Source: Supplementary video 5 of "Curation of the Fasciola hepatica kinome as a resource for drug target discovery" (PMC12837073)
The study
The authors catalogue the protein kinases of the parasitic liver fluke Fasciola hepatica, then keep immature and adult flukes in culture with protein kinase inhibitors, the reference drug triclabendazole or the solvent DMSO for up to 72 h, and judge worm viability by eye every 24 h.

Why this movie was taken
It is one of eight reference clips illustrating the motility scale used by the observers, which runs from 0 (no movement even after mechanical stimulation with forceps) to 3 (normal movement). This clip shows immature flukes; two are in view. In the study, immature flukes were collected from rat livers four weeks after infection and cultured in RPMI-1640 medium with chicken serum at 37 °C. They were viewed with a stereo microscope at 10x magnification. No fluorescent marker is described. It is a single view, without panels, printed clock or scale bar. The treatment of these two worms, the frame interval and the scale are not stated.

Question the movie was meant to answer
How much, and in what way, does each immature fluke move during the clip?

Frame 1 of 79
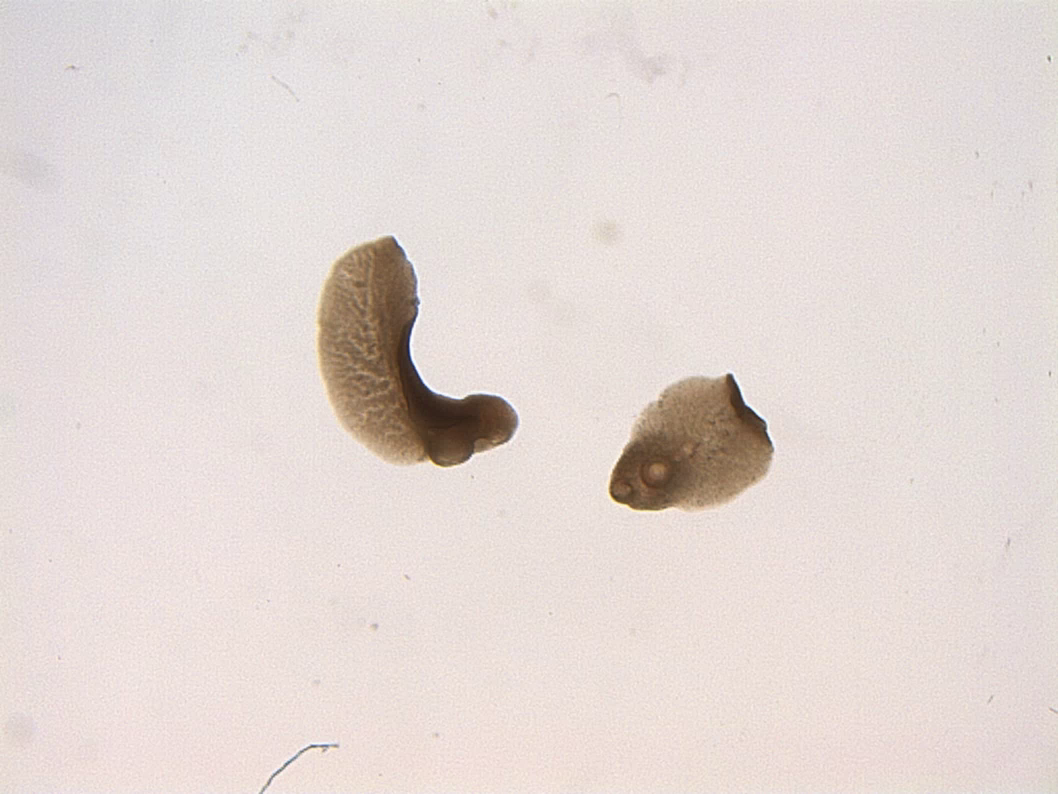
Two immature liver flukes lie free in the dish, each a flat, unsegmented worm that moves by working muscle against its own soft, fluid-filled tissue. In *Fasciola*, circular, longitudinal and diagonal fibres lie beneath a syncytial tegument: circular contraction lengthens and thins the body, longitudinal contraction shortens it, and one-sided contraction bends it. Paired cerebral ganglia and nerve cords coordinate this, and the oral and ventral suckers provide feeding and anchorage. Kinase inhibitors or triclabendazole could weaken movement through muscle, nerve, tegument or energy supply, so motility serves as a broad readout of viability. The treatment of these two worms is not stated.

The larger fluke is bent into a C, its anterior turned on its side so that the ventral sucker probably forms the rounded bulge behind the head. Its concave flank looks dense, because folded or contracted tissue absorbs more light, and the branching pattern in its broad body is probably the gut caeca. The smaller fluke is short and broad, showing both suckers on its cone-shaped anterior, with its rear margin apparently folded over. These postures could reflect active muscle tone or a passive resting shape; only later frames can tell which.

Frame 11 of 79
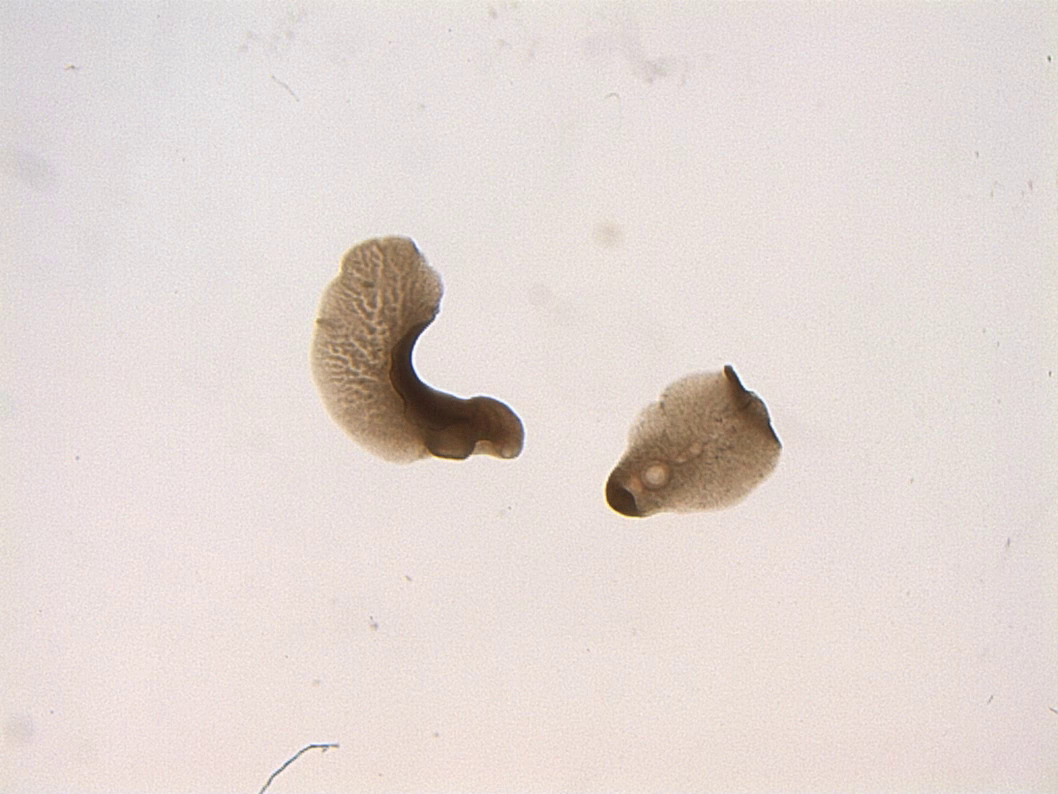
Both flukes are contracting their own muscle while debris around them stays put, which settles the earlier question: these postures are at least partly active, not just a passive resting shape. The movement is local bending and reshaping, strongest at the ends, and neither worm crawls away.

The smaller fluke curls its head. Its oral tip darkens progressively over the second half of the interval until a sharp-edged dense cap hides the oral sucker, probably because longitudinal fibres on one face shorten and fold the tip over, doubling the tissue. Meanwhile its ventral sucker looks clearer as the tissue around it thins. The rear fold persists with only small changes.

The larger fluke bends its head tip toward its ventral sucker, deepening the gap between them. Early in the interval its rear spreads as the folded inner margin opens, exposing more gut branches, while further forward the inner flank rolls over the midbody as a sharp-edged dense band. A small crease on the outer margin suggests local contraction. Regional activity like this requires working muscle and probably nervous control, but it does not reveal the treatment.

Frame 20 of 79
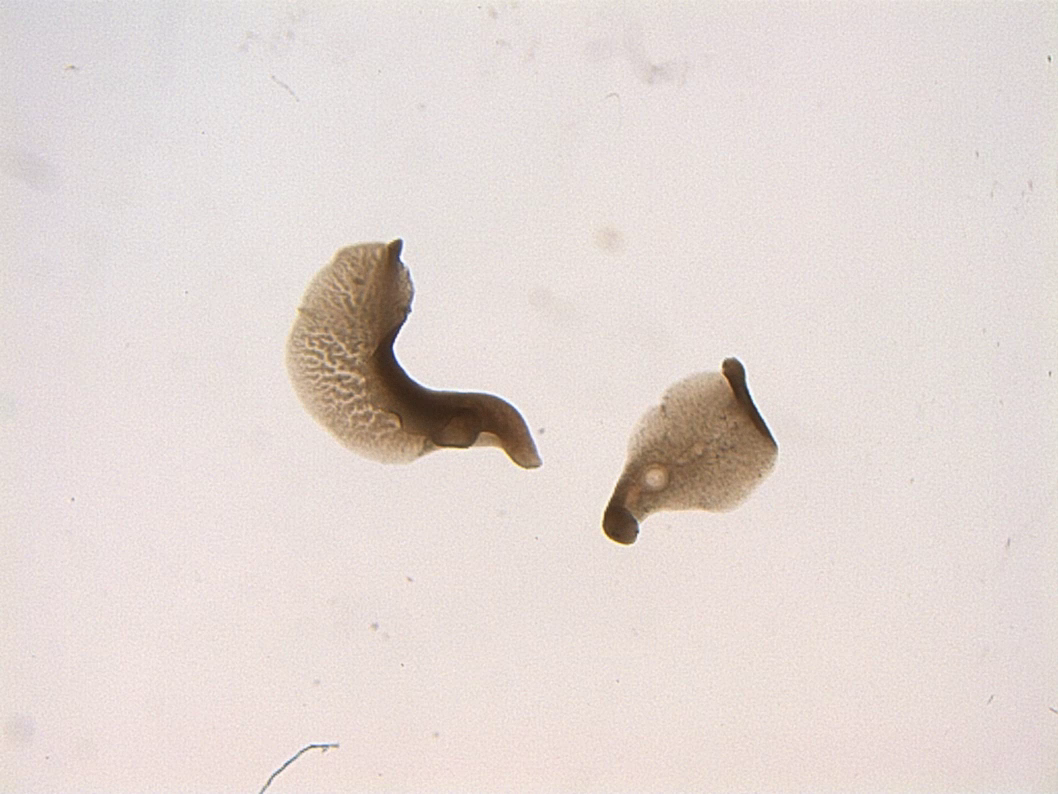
Both flukes now extend their heads, the opposite phase to the earlier curling. The likely mechanism is circular muscle squeezing the front while longitudinal fibres relax, so the incompressible tissue is pushed forward.

The smaller fluke acts first: its folded cap swings sideways and draws out into a narrow neck, then the tip curls back over itself into a blunt, dense knob, so extension has already begun to reverse. Its ventral sucker barely moves, so the work is confined to the region ahead of it. Its rear margin also rolls into a more continuous dense ridge.

The larger fluke follows more gradually, its blunt head tapering to a slender tip. Late in the interval the outer margin of its broad midbody bulges away from the head by nearly a tenth of the body length, spreading the gut branches, while the ventral sucker and the rear end stay nearly in place. The midbody therefore broadens, probably by flattening, as the head reaches out, without crawling. Its rear corner folds to a dense point. Alternating extension and shortening resembles probing, but without evident sucker grip it yields no travel.

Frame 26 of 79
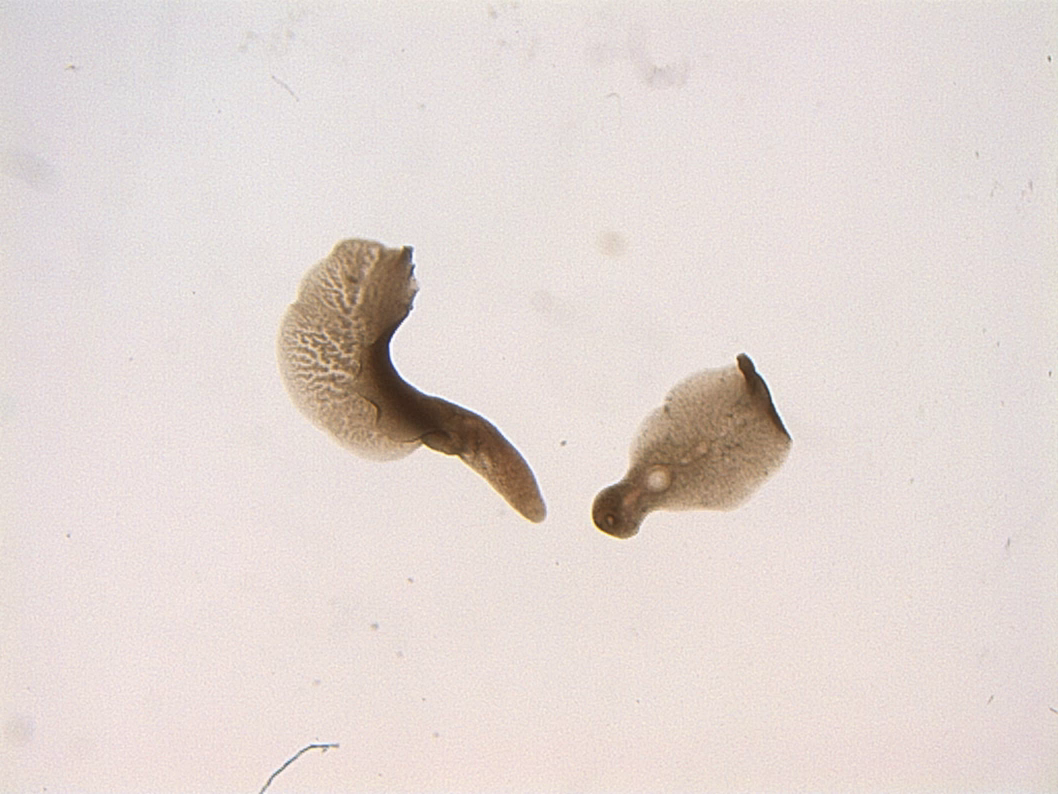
The larger fluke keeps extending its head throughout the interval. The part ahead of the ventral sucker straightens and reaches much further, while the sucker bulge flattens and slips slightly backward. The head becomes fuller rather than thinner, with pale internal streaks appearing, so circular squeezing of the head alone does not explain it. The worm is probably also pushing tissue forward from the body and untwisting to show more of its flat face. Its broad rear stays active: the outer margin becomes scalloped, the inner margin crinkles, and the gut branches crowd together, suggesting local contraction there.

The smaller fluke unfolds its tip. The dense cap rounds out and a ringed opening, probably the oral sucker, comes into view, so much of the knob was folded or tilted tissue. The ventral sucker barely moves while the rear ridge shifts backward, so the hindbody lengthens. Both worms still reshape around a nearly fixed midpoint without crawling away.

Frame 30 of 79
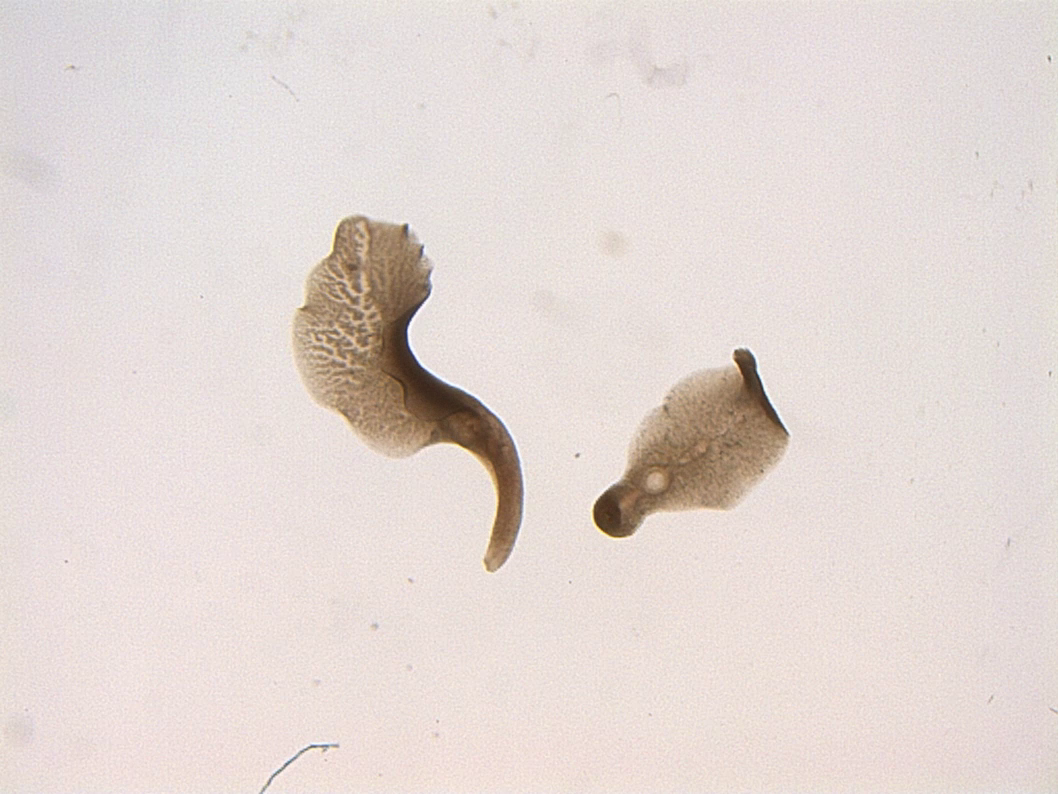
The larger fluke turns straight reaching into a sideways sweep. Its head bends quickly at first, then more slowly, until the body forms an S, probably because longitudinal muscle shortens along one side of the forebody. The head also becomes longer and clearly thinner, which this time fits circular squeezing, although the pale streaks fade, so part of the narrowing may be the head rolling edge-on. A pale notch appears at the tip, probably the oral sucker coming into profile. The ventral sucker bulge merges into a smoother outline, suggesting that the midbody is twisting.

Its hindbody shifts backward as the inner margin fans out and the outer margin pinches into deeper lobes, so front and rear work at the same time but differently, without clear crawling.

The smaller fluke does much less: its tip darkens again and the ringed opening fades, consistent with slight refolding or tilt, while its ventral sucker hardly moves. The two worms therefore differ in amplitude, for a reason the clip does not show.

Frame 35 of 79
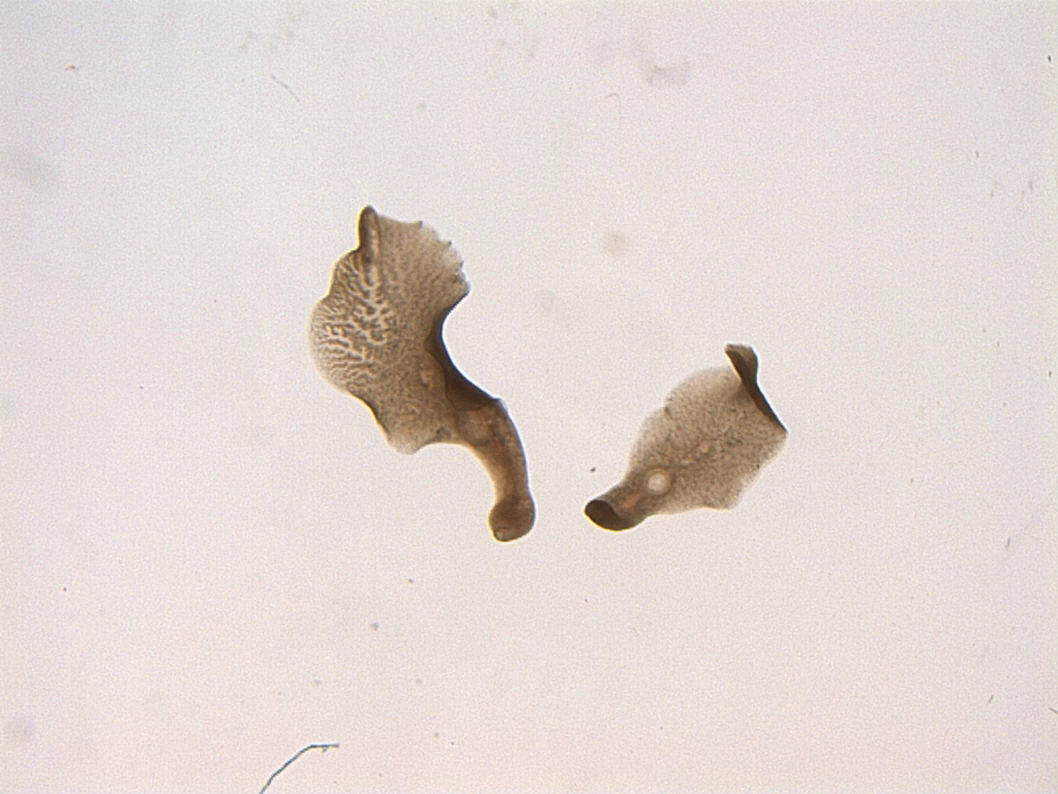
The larger fluke now reverses its reach. Its forebody shortens and thickens, slowly at first and then faster, as the tip hooks over and rounds into a dense knob. Longitudinal muscle probably contracts here, more strongly along one face, so the tip curls and its tissue overlaps. The pale notch, probably the oral sucker, is largely lost from profile as this happens.

The hindbody swings sideways while its inner margin fans wider, and the outer rear corner rolls into a dense ridge. The dark band along the concave flank narrows, and a pale oval emerges beside it, suggesting that the midbody is untwisting or unfolding. This is a sideways shift of the body, with no clear sucker-driven step.

The smaller fluke flattens and tilts its rounded tip into an oblique, sharp-edged flap, while its ventral sucker again stays put. That edge supports folding as the source of the dense cap. Its folded rear corner opens slightly, so both ends are active, still at lower amplitude.

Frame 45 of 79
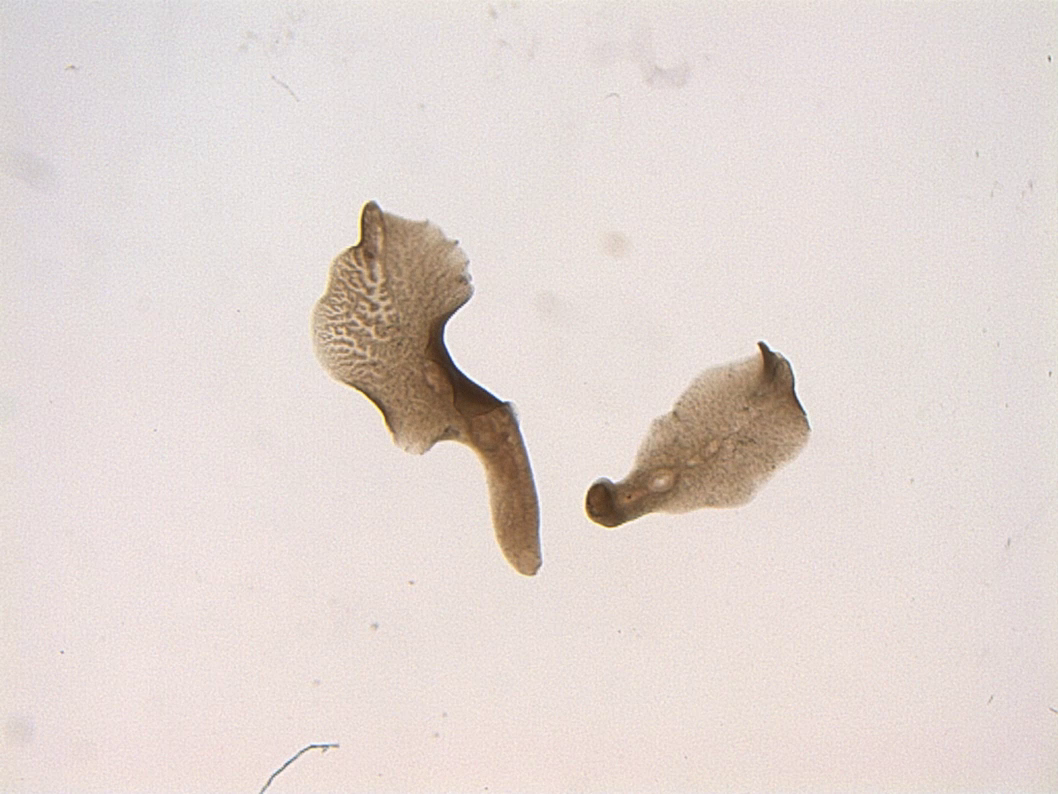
The larger fluke reverses its hooked contraction and reaches out again. The knob first becomes angular as a pale tip, probably the oral sucker, re-emerges; the head then uncurls quickly and lengthens more slowly into a straight, full column. Much of the knob was therefore overlapping tissue, not shortened muscle alone. Longitudinal fibres on the curled face probably relax, while circular or opposing muscles push the tissue forward. The hindbody changes little, so this cycle is mostly confined to the forebody.

The smaller fluke moves more than before. Its folded flap quickly draws out into a slender, curved neck, then curls sideways and pulls back into a dense, rounded knob, probably by longitudinal contraction on one side. Meanwhile its hindbody lengthens backward, and the dense rear fold partly opens. The ventral sucker keeps its place but goes from round to oval, through stretch or tilt. This narrows the activity gap between the worms noted earlier, though neither crawls.

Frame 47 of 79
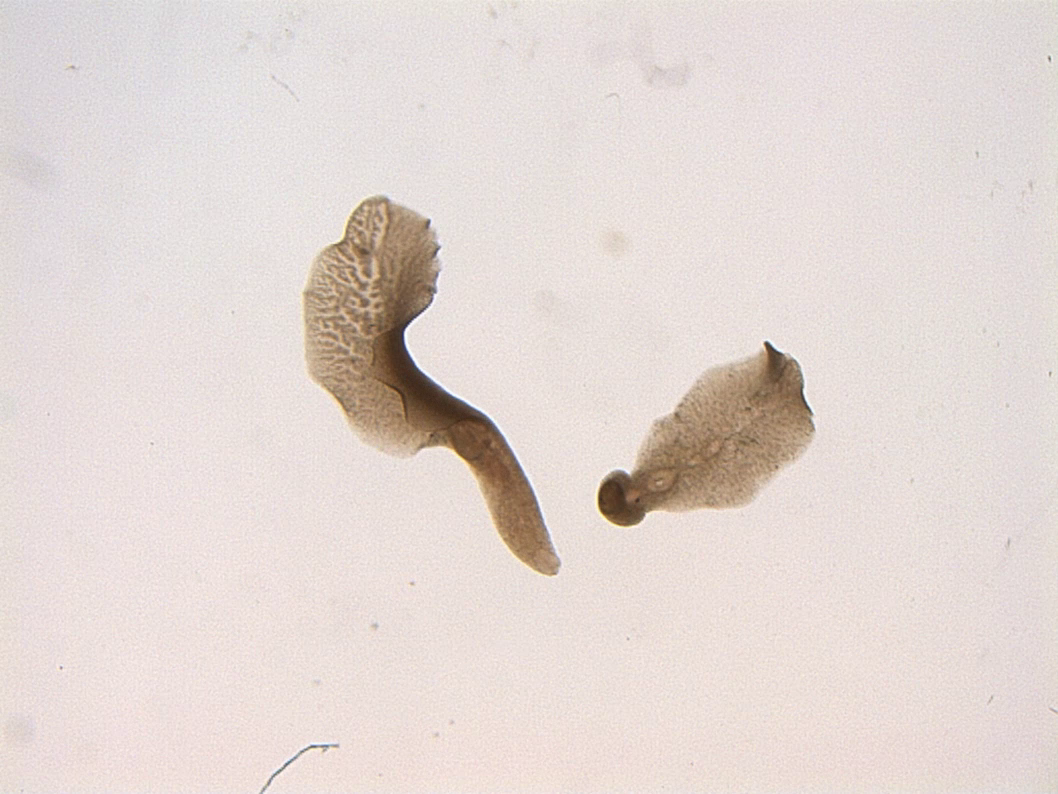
The larger fluke now recruits its midbody and hindbody, which were nearly quiet during the last reach. The inner flank rolls over the body, so the dense band widens behind a sharp edge and covers the pale oval. This supports the earlier unfolding explanation for that oval's appearance. Circular or diagonal fibres probably draw this side inward. Meanwhile, the rear corner unrolls from a dense ridge into a thin lobe showing gut branches, and the hindbody swings outward. The forebody stays extended but pivots, smoothing the bulge at its base, perhaps as the ventral sucker turns out of profile. Most of this happens at the start, then slows.

The smaller fluke continues retracting its head: the knob closes on the ventral sucker and the neck shortens, mostly late in the interval. The sucker stays nearly in place and looks narrower, through compression or tilt. Longitudinal contraction ahead of the sucker, combined with curling, probably explains this, while the hindbody barely changes.

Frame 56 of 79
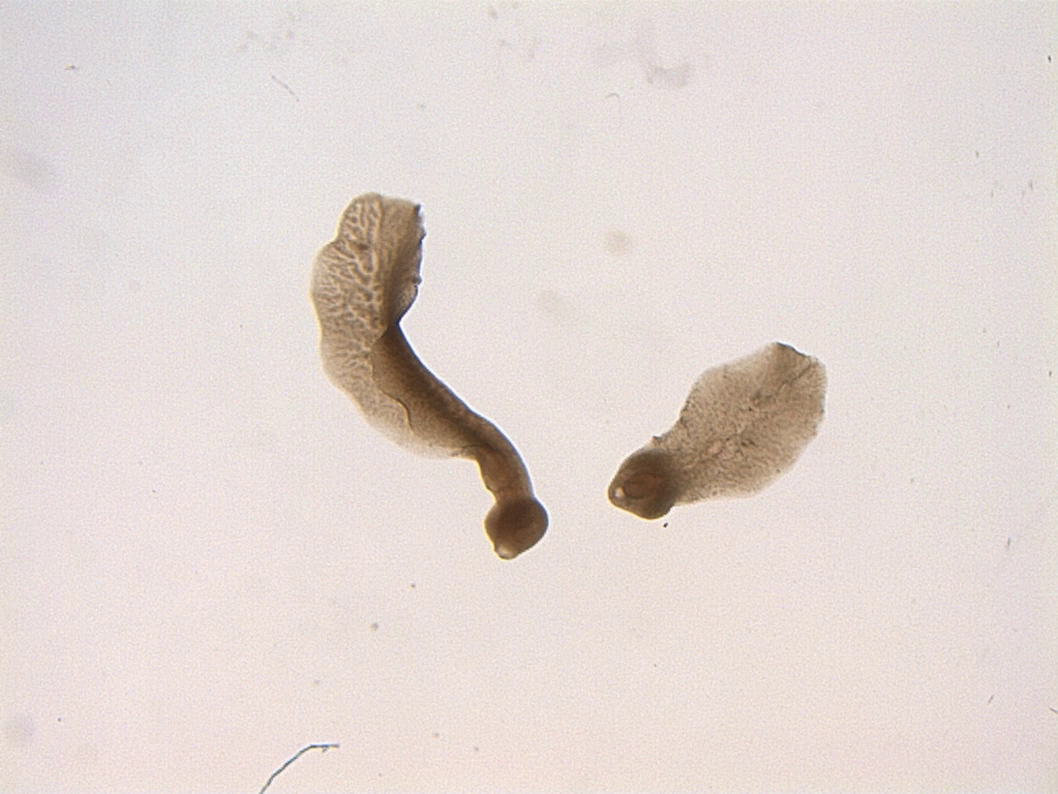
Both flukes now shorten their forebodies, but the head tips stay exposed, unlike in the earlier hooked folds. The larger fluke holds its reach at first, then quickly gathers its tip into a dense, round knob that keeps thickening more slowly. The pale tip, probably the oral sucker, still points outward, so longitudinal contraction probably bunches tissue around it, although some curling may add density. Just behind, the neck narrows, consistent with local circular squeezing. The midbody and hindbody also draw inward: the broad flank narrows, the rear inner margin rolls tighter, and the flank overlap spreads forward. This probably combines circular or diagonal contraction with twisting.

The smaller fluke uncurls its knob into a blunt, dense cone. A small pale spot at its tip, probably the oral opening, appears as the forebody bunches around the ventral sucker. That sucker is first carried forward toward the tip, then slightly back, so it is not holding a fixed grip. The folded rear corner opens early, and the worm reaches its greatest length before starting to shorten. Both worms remain active along much of their length, without crawling.

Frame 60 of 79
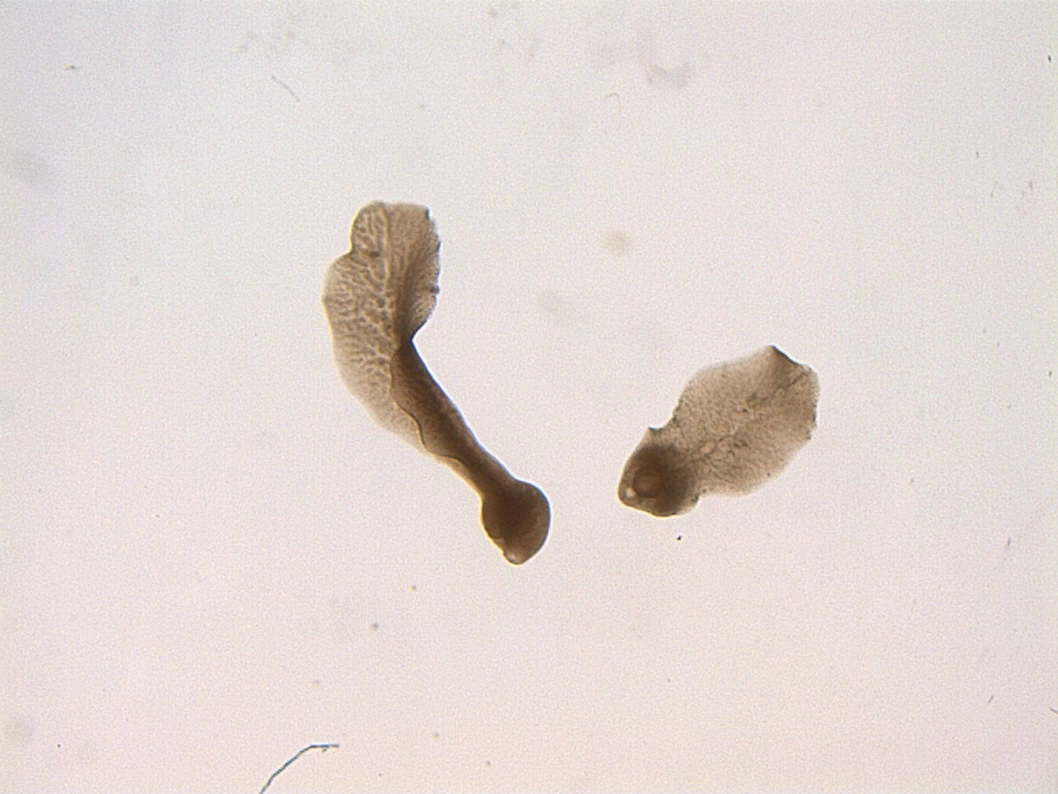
Both flukes deepen the forebody shortening already under way. In the larger worm the contraction spreads backward from the tip: the narrow neck widens and merges into the dense knob early on, giving a club-shaped head, then changes more slowly. Longitudinal fibres there probably shorten as the circular squeeze behind the knob relaxes. Its midbody straightens and narrows as the overlapping flank extends toward the outer margin, consistent with continued circular or diagonal contraction and twisting. The rear inner margin opens slightly, partly reversing its earlier roll, while the outer notch deepens.

The smaller fluke draws its head and hindbody closer together. Its ventral sucker becomes rounder and clearer, with the probable oral opening still visible, so the forebody is probably turning its face into view while shortening. A deeper shoulder notch and denser rear corner suggest local contraction or refolding.

The larger worm shifts slightly as a whole, but a loose speck beside the smaller one moves the same way, so fluid flow may contribute; this is not clear crawling.

